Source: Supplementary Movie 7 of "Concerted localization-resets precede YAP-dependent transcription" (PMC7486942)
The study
The authors tag the native YAP gene with eGFP by CRISPR in MCF10A cells, a non-transformed human breast epithelial line, and film where YAP, a transcriptional regulator, sits in single living cells under different conditions. They also film transcription of YAP target genes in separate reporter lines.

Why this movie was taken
It is the wounding experiment. Cells were grown for 3 days into a very dense monolayer, imaged, gently scratched with a 20 µL pipette tip, and imaged again, with about a 1-min delay between wounding and the first image after it. There is one grayscale panel; brightness reports YAP-eGFP. The authors note that YAP is excluded from nucleoli. The first frame is labelled "pre-wound" and the last 295 min. The frame interval is not stated. Scale bar 20 µm. The frames shown do not label the wound edge.

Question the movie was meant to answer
Does the distribution of YAP between nucleus and cytoplasm change after the monolayer is wounded, and if so, when and in which cells?

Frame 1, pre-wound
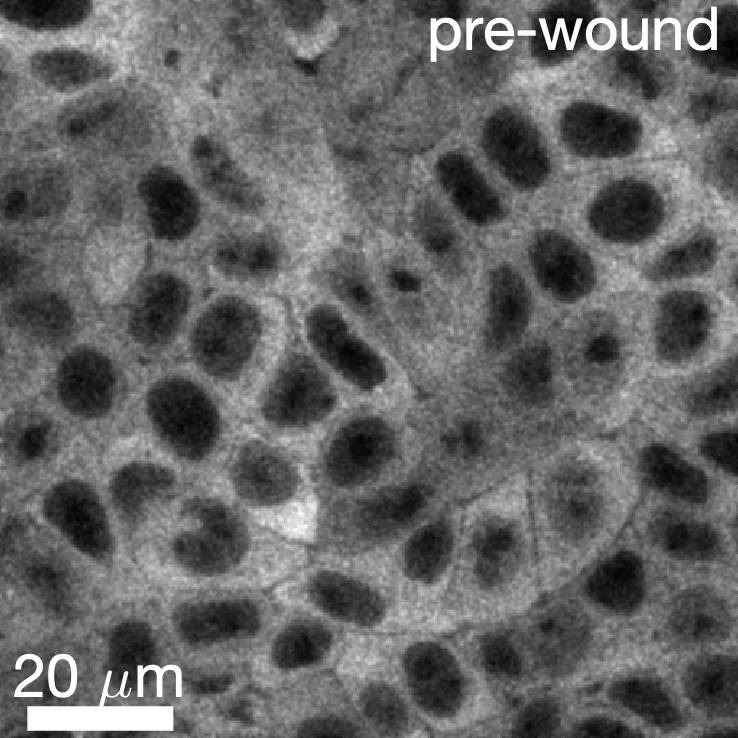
These MCF10A cells form a crowded epithelial sheet that holds YAP mostly out of its nuclei: nearly every nucleus is a dark oval set in brighter cytoplasm filled with YAP-eGFP. YAP has no DNA-binding domain of its own and activates genes mainly through TEAD factors, so its nuclear level limits what it can do. From other work, YAP shuttles continually across the nuclear envelope. At high density, cell-cell contacts, small spread area and low tension favour LATS1/2 phosphorylation of YAP, which promotes 14-3-3 binding, cytoplasmic retention and net export. Because eGFP is on the native gene, the signal reports YAP at its own expression level.

The sheet is tightly packed, with small, closely spaced nuclei, some elongated or indented, and fine dark lines marking some cell borders. Exclusion is not uniform. Some nuclei are very dark, while a few almost match their cytoplasm and are given away mainly by a dark spot, probably a nucleolus. Those cells may retain more nuclear YAP, or their nuclei may lie partly out of focus, with cytoplasm blurring in.

The scratch will remove neighbours and free space, testing whether YAP then enters nuclei, how fast, and whether only near the edge or deeper in the sheet.

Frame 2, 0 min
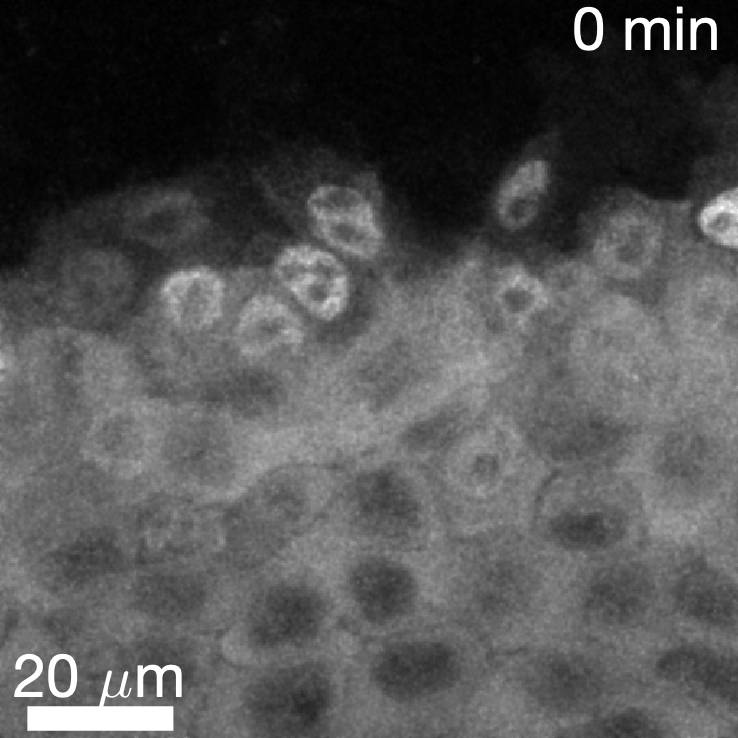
The scratch has removed part of the sheet, and YAP is already nuclear in several cells at the new edge. Their nuclei outshine their cytoplasm, from slightly to more than twofold, and dark nucleoli stand out inside them. About 25-30 µm back, a few nuclei roughly match or slightly exceed their cytoplasm. Deeper cells still exclude YAP, though less sharply, perhaps because of focus.

With only about a minute since wounding, new YAP synthesis cannot explain this. Existing YAP may have been imported or retained after lost contacts, altered tension or an osmotic disturbance shifted the shuttling balance. Calcium is a weaker candidate for driving entry: scratching raises it within seconds in wound-edge breast epithelial cells [PMC5982755], but in the authors' companion movie of this line, releasing stored calcium drives YAP out of nuclei. The brightest nuclei also sit in unusually dim cytoplasm, so torn membranes may have leaked cytosolic YAP while nuclear YAP was retained. Leakage alone would not easily make a YAP-poor nucleus bright, but display scaling may differ, and individual cells cannot be matched across the scratch. Two very faint edge cells also have nuclei slightly brighter than their cytoplasm, so they are probably out of focus or thin, not emptied of YAP.

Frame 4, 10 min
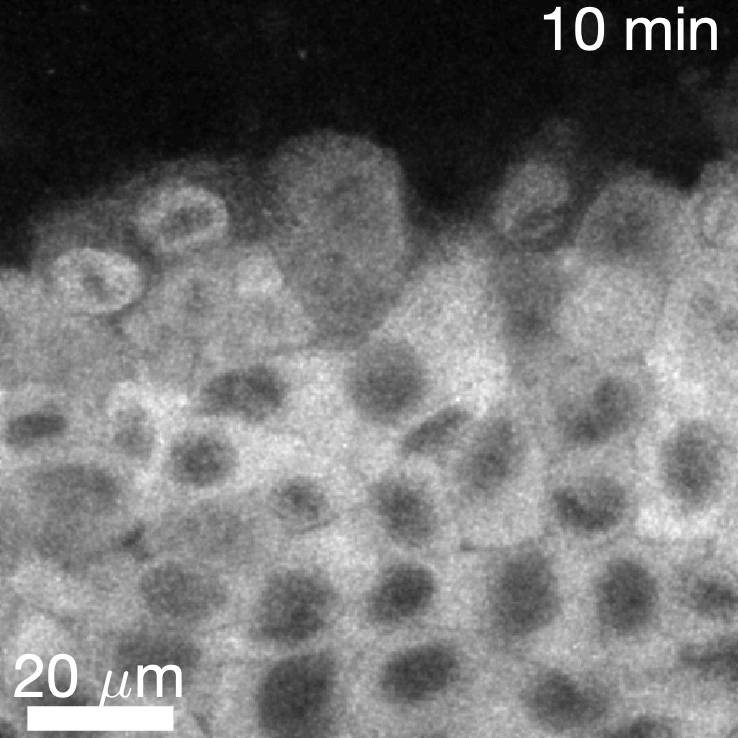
The edge cells are losing their early nuclear enrichment of YAP. In the central pair, bright nuclei give way within 10 min to nearly even signal across nucleus and cytoplasm, with faint dark spots, probably nucleoli, still marking the nuclei. Their cytoplasm brightens as the nuclei fade, by more than the sheet as a whole, so YAP is probably leaving by export, faster than import replaces it. Filling of the cytoplasm argues against continuing leakage, though torn membranes could have resealed.

The early shift therefore looks largely reversible. Calcium could be what ends it: in other work, scratching MCF10A cells raises calcium at the edge [PMC5982755], and in the authors' companion movie of this line, releasing stored calcium turns nuclear YAP to even by 10 min and excluded by 15-20 min. YAP-eGFP does not report calcium, so this remains a guess.

The timing differs between cells. The two faint edge cells become strongly nuclear by 5 min and still are at 10 min, though already less so. Deeper cells keep YAP out of their nuclei, and their sharper contrast may partly reflect better focus.

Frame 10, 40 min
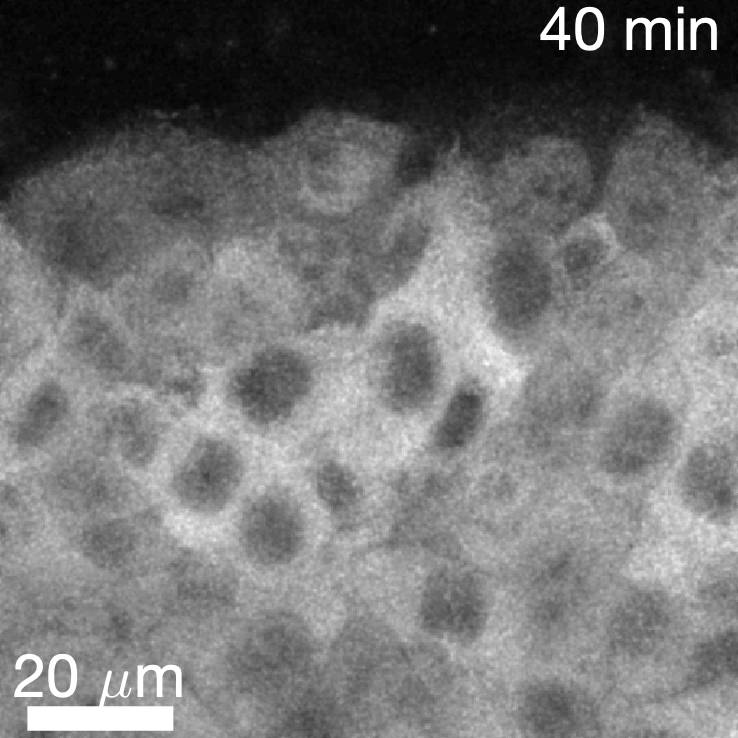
The edge cells complete the retreat of YAP from their nuclei while the sheet begins to close the wound. The two edge cells that still had bright nuclei at 10 min lose that enrichment by about 15-20 min, and by 40 min their nuclei are as dim as or dimmer than their spread cytoplasm. That they live and spread supports a reversible response, not lethal damage. Timing still varies: another edge cell keeps a faintly brighter nucleus until about 35 min, and a central one may be regaining nuclear YAP at 40 min, though overlapping cells could mimic this.

Behind the edge, a second change seems to be starting. Some nuclei that clearly excluded YAP fade into nearly even signal with dimmer cytoplasm, while neighbours stay sharply dark. Such patchiness argues against a simple focus shift, although single nuclei could leave the focal plane. Probably, stretching and loosening contacts reduce YAP's cytoplasmic retention in some cells first.

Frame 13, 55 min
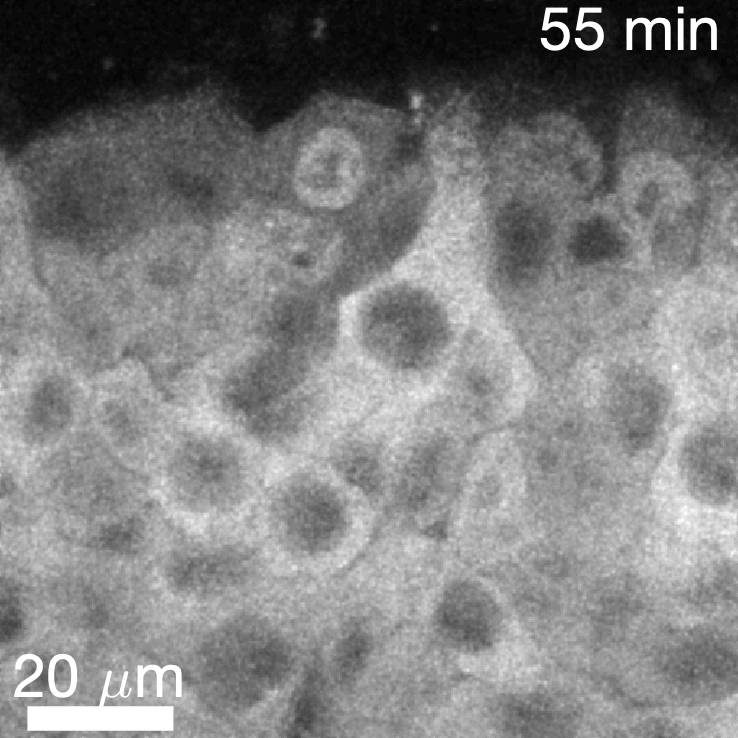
A second, slower wave of nuclear YAP entry is now under way in some edge cells. The central edge cell, whose recovery was doubtful at 40 min, strengthens step by step into a sharply outlined nucleus, brighter than its cytoplasm and with dark nucleoli, so overlap is now an unlikely explanation. An edge cell further along gains a bright nucleus around a dark spot by 50-55 min. Sustained spreading and tension, with weaker LATS inhibition, may favour import or nuclear retention. Rebound from a calcium-driven exit is an alternative: in the authors' companion movie, YAP expelled by calcium release is back to even or mildly nuclear by 55-75 min without any wound.

Position at the edge alone does not decide the response: the broad edge cells still have dim nuclei. A bright cell just behind them pushes a protrusion forward between its neighbours, and its nucleus becomes larger and rounder in outline, perhaps flattening, yet still excludes YAP. Migration and nuclear reshaping can therefore precede YAP entry. Beside it, a small, dark nucleus fades to nearly even signal around a nucleolus-like spot, and one deeper nucleus becomes slightly brighter than its cytoplasm, though focus could contribute to both.

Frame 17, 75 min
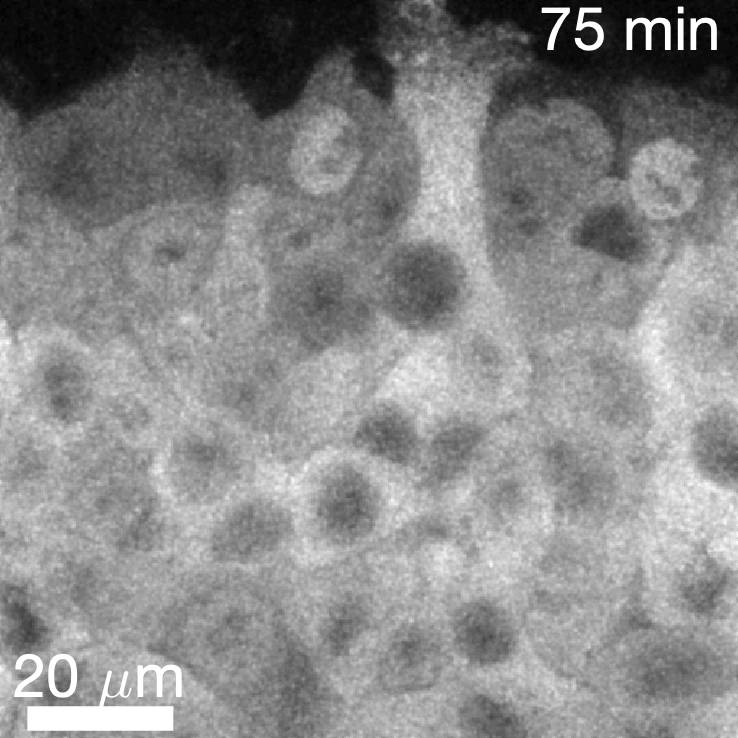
The edge cells keep rebuilding nuclear YAP while the sheet advances. The central edge cell holds its enriched nucleus throughout, and the cell further along, first only a partial ring of signal, resolves by 70-75 min into a round nucleus brighter than its cytoplasm with dark nucleoli. Such persistence contrasts with the first pulse, which faded within about 15 min, and suggests a sustained shift toward import or retention, probably tied to spreading and weaker LATS activity.

The bright cell now thrusts more than 10 µm into the wound, spreading an irregular, probably ruffling front, and its nucleus follows by about 5 µm. That nucleus remains YAP-poor, so strong protrusion and free space do not suffice. Between these cells, a dark edge nucleus fades to even signal around two nucleolus-like spots, consistent with YAP entry, though a focus change is possible.

Farther back, two nuclei become more clearly YAP-poor, and the slight enrichment I noted in one deeper nucleus is lost, so a steady inward wave is not supported.

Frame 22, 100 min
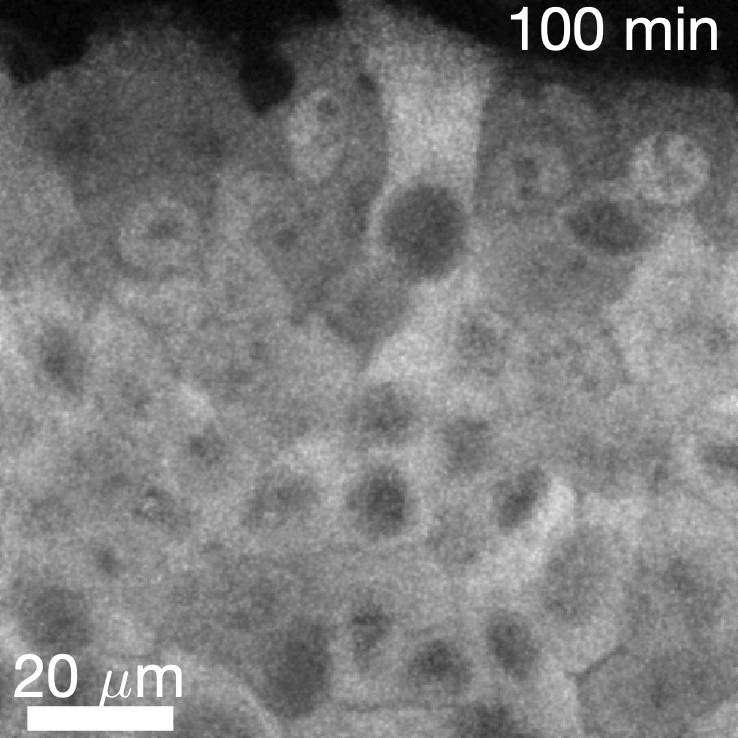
More cells near the edge are now concentrating YAP in their nuclei. The edge cell whose nucleus had faded to even signal around two nucleolus-like spots shows a nucleus slightly brighter than its cytoplasm by 95-100 min, which strengthens the reading of YAP entry over a focus change. A cell in the second row also develops a faintly YAP-enriched nuclear ring around a dark nucleolus from about 80-85 min, so the wound response is not confined to cells touching free space. Import or retention probably rises as spreading and tension pass through contacts, weakening LATS restraint. The central responder stays enriched with a little less contrast by 100 min, while the one further along holds its level.

The bright migrating cell carries its nucleus about 7 µm further forward, still strongly YAP-poor, and a small YAP-poor nucleus persists beside enriched neighbours. Local history or signalling state may set each cell's threshold. Two edge cells have nearly enclosed a small gap as the sheet advances. Deeper nuclei remain mixed, mostly mildly YAP-poor or even.

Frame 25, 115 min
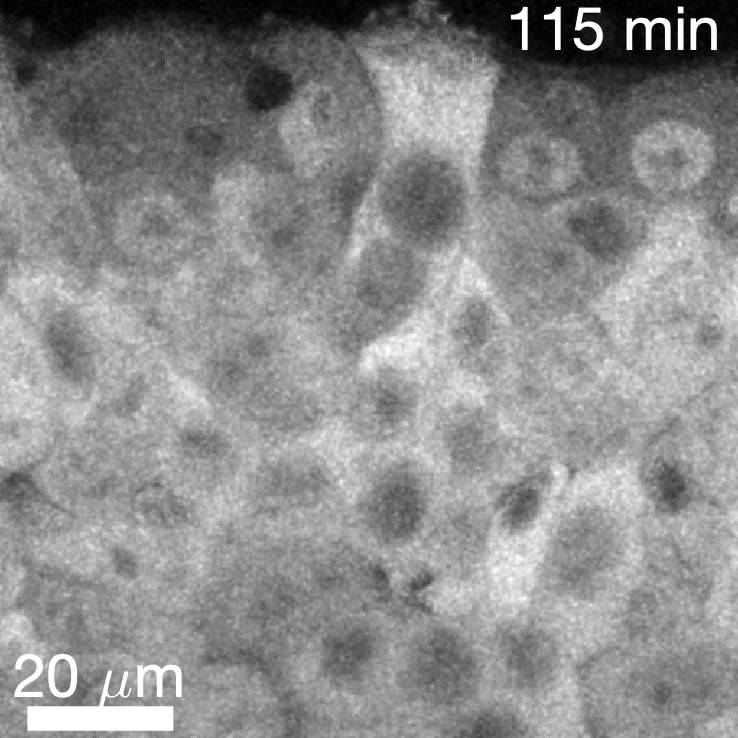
The front cells are consolidating their nuclear YAP while the sheet behind them stays mixed, with many nuclei only mildly YAP-poor. The edge cell that began as an even nucleus with nucleolus-like spots now shows a clear bright ring of YAP, its nucleus rising from about 1.1 to 1.2 times its cytoplasm over the 15 min, so import or retention there probably still outpaces export. Its neighbour has reached a plateau, holding at about 1.4 times. The second-row responder stays only weakly enriched. Cells therefore enter the response at different times and settle at different levels.

The bright migrating cell moves its large nucleus about 4-5 µm forward behind a ruffling front, still excluding YAP, and the small YAP-poor nucleus beside the responders has not converted either. Spreading alone therefore remains an inadequate trigger.

About 70 µm back, a bright cell extends its cytoplasm away from the wound, and by 115 min small dark clefts open between cells near its tip. Junctions there may be loosening under rearrangement or pull, yet nearby nuclei still exclude YAP, so local remodelling is not yet matched by YAP entry.

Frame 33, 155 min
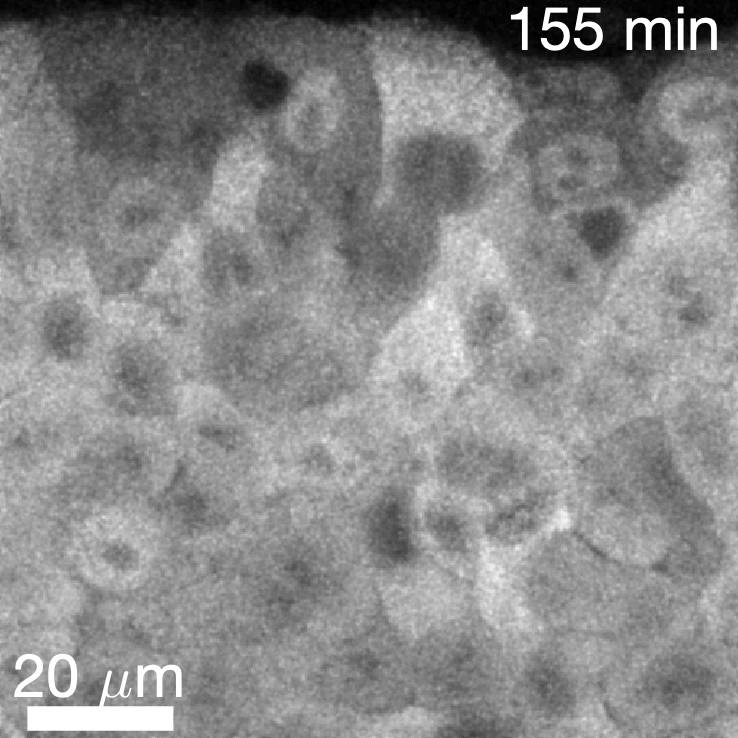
A cell about 70 µm behind the edge divides, mixing its YAP without any need for a change in Hippo signalling. It rounds up from 120 min, its YAP-poor nucleus shrinks and blurs by 130 min, and by 135 min YAP fills the round body almost evenly, as expected when the nuclear envelope breaks down and removes the barrier. A faint dark line crosses it by 140 min and two fainter bars lie apart at 145 min, probably condensed chromosomes that exclude YAP, and by 150 min a cleft separates two daughters. A neighbouring nucleus stretches into a bar beside them and loses contrast, from about half its surroundings at 130 min to about 0.8 by 150-155 min. YAP entry or a nucleus leaving focus could explain that, so it does not settle whether squeezing drives import. The small clefts seen earlier close by about 130 min, but new ones open around the rounded cell.

At the front, three responding cells keep YAP-rich nuclei, the most compact sharpening from 135 min. The migrating cell moves its nucleus about 4 µm and broadens its front, still excluding YAP. About 70 µm back, another cell builds a YAP-rich ring around a nucleolus, from nearly even at 115 min to about 1.15 times its cytoplasm by 130-155 min, so entry also occurs far from the wound.

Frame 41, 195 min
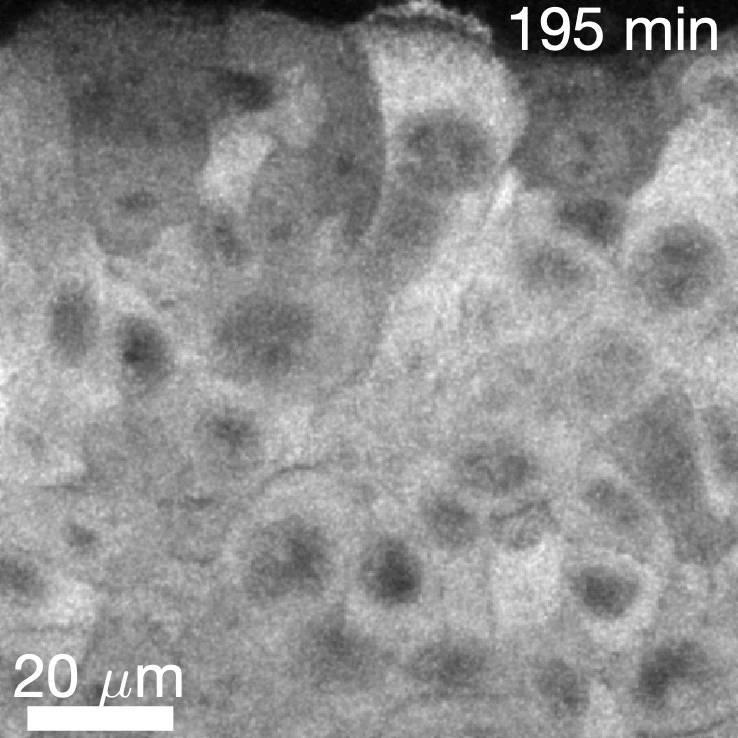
Some cells regain YAP exclusion while the sheet as a whole stays mixed. A bright cell advancing just behind the edge held nearly even YAP around its nucleoli until about 150 min, but its nucleus is clearly YAP-poor by 175-180 min, at about two-thirds of its cytoplasm, so export or cytoplasmic retention probably gained on import. Several deeper nuclei also darken, though focus could contribute, and many stay only mildly YAP-poor. The deep cell's YAP-rich ring has faded by 195 min.

The edge responders weaken unequally. Two lose contrast but stay slightly YAP-rich. The central one narrows to a crescent at 165-175 min as a dim neighbour presses on or slides over it, and what remains visible is still YAP-rich, so its shrinking profile is not good evidence of export.

The dividing cell's daughters show YAP-poor nuclei by about 170 min and keep them. Exclusion thus returns 30-35 min after mixing, as reassembled envelopes restore the barrier, so Hippo restraint is probably still strong there.

The migrating cell builds a pronounced ruffle, its nucleus moving about 3 µm forward and still YAP-poor. Behind it, another cell elongates toward the wound while its nucleus fades to nearly even, through YAP entry or leaving focus.

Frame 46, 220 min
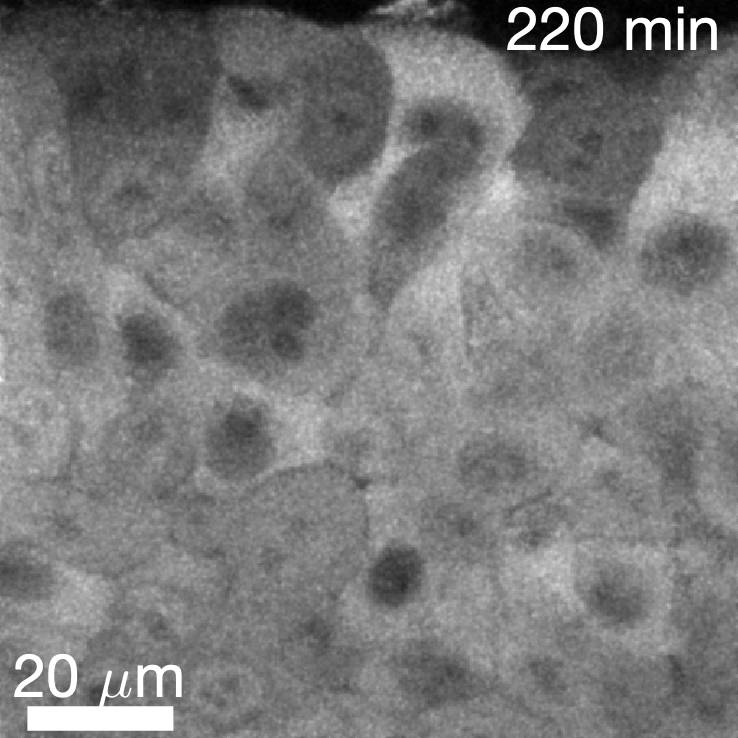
A second cell, roughly 70 µm behind the edge, has probably just entered mitosis. Its nucleus still excludes YAP at 215 min, when it looks coarsely mottled, but by 220 min YAP fills a smooth, rounded cell evenly while the adjacent nucleus stays sharply dark. That abrupt mixing fits nuclear envelope breakdown better than Hippo-regulated import, though the separation of daughters would be needed to confirm it.

At the front, a dim, elongated body, probably a YAP-poor neighbour, slides against, over or under the bright migrating cell's nucleus. From 205 min the nucleus looks indented and by 220 min it reads as a cap-like crescent. Because the neighbour is almost as dim as the nucleus, true indentation cannot be separated from overlap. The nucleus stays YAP-poor throughout, so contact or pressure there brings no visible entry. The dim edge cell beside it retracts its trailing tail by 210 min and rounds its rear, its YAP staying nearly even around a nucleolus.

The last clear edge responder fades to even signal or slightly below by 220 min, and another near it is barely enriched. Several individual nuclei behind the front become clearer YAP-poor ovals, consistent with returning restraint in those cells, although focus varies.

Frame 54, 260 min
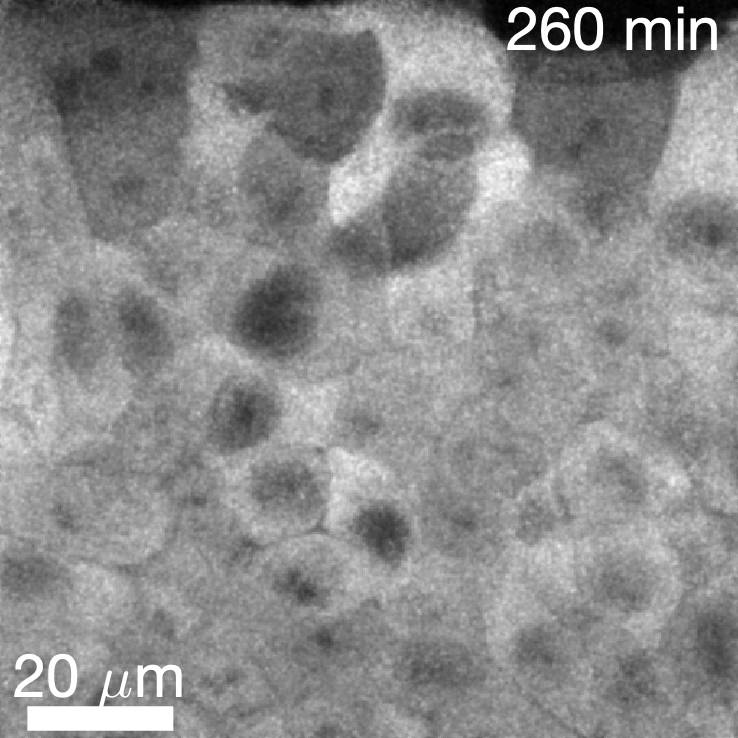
The second mitotic cell completes division, and both daughters shut YAP out of their nuclei again. A thin dark plate crosses the evenly filled body at 230 min and gives way by 235 min to two dark bars about 14 µm apart, with dark clefts on both flanks. These are probably chromosomes aligning and separating while the cell pinches in, and they show that condensed chromosomes hold less YAP than the cytoplasm around them even without an envelope. Faint nuclei appear by 245 min and two YAP-poor nuclei lie in separate cells, divided by a dark border, by 250-255 min. The mixing at 220 min was therefore mitotic. Exclusion returns 30-35 min after it, similar to the first division, so rebuilt envelopes and cytoplasmic retention probably restore it even in a wounded sheet.

At the front, the dim neighbour draws in its long rear and becomes broader, from about 240 min. The migrating cell's nucleus shows a full oval outline at 240 min; at other times a thin strip of brighter cytoplasm crosses it, making its front part look like a bar. Strong flattening is therefore doubtful, and the nucleus stays YAP-poor.

The lobed nucleus behind them becomes more compact and darker by 250-260 min, suggesting stronger exclusion, though focus may contribute. The dim edge cells remain nearly even around their nucleoli, so no new wave of entry is evident.

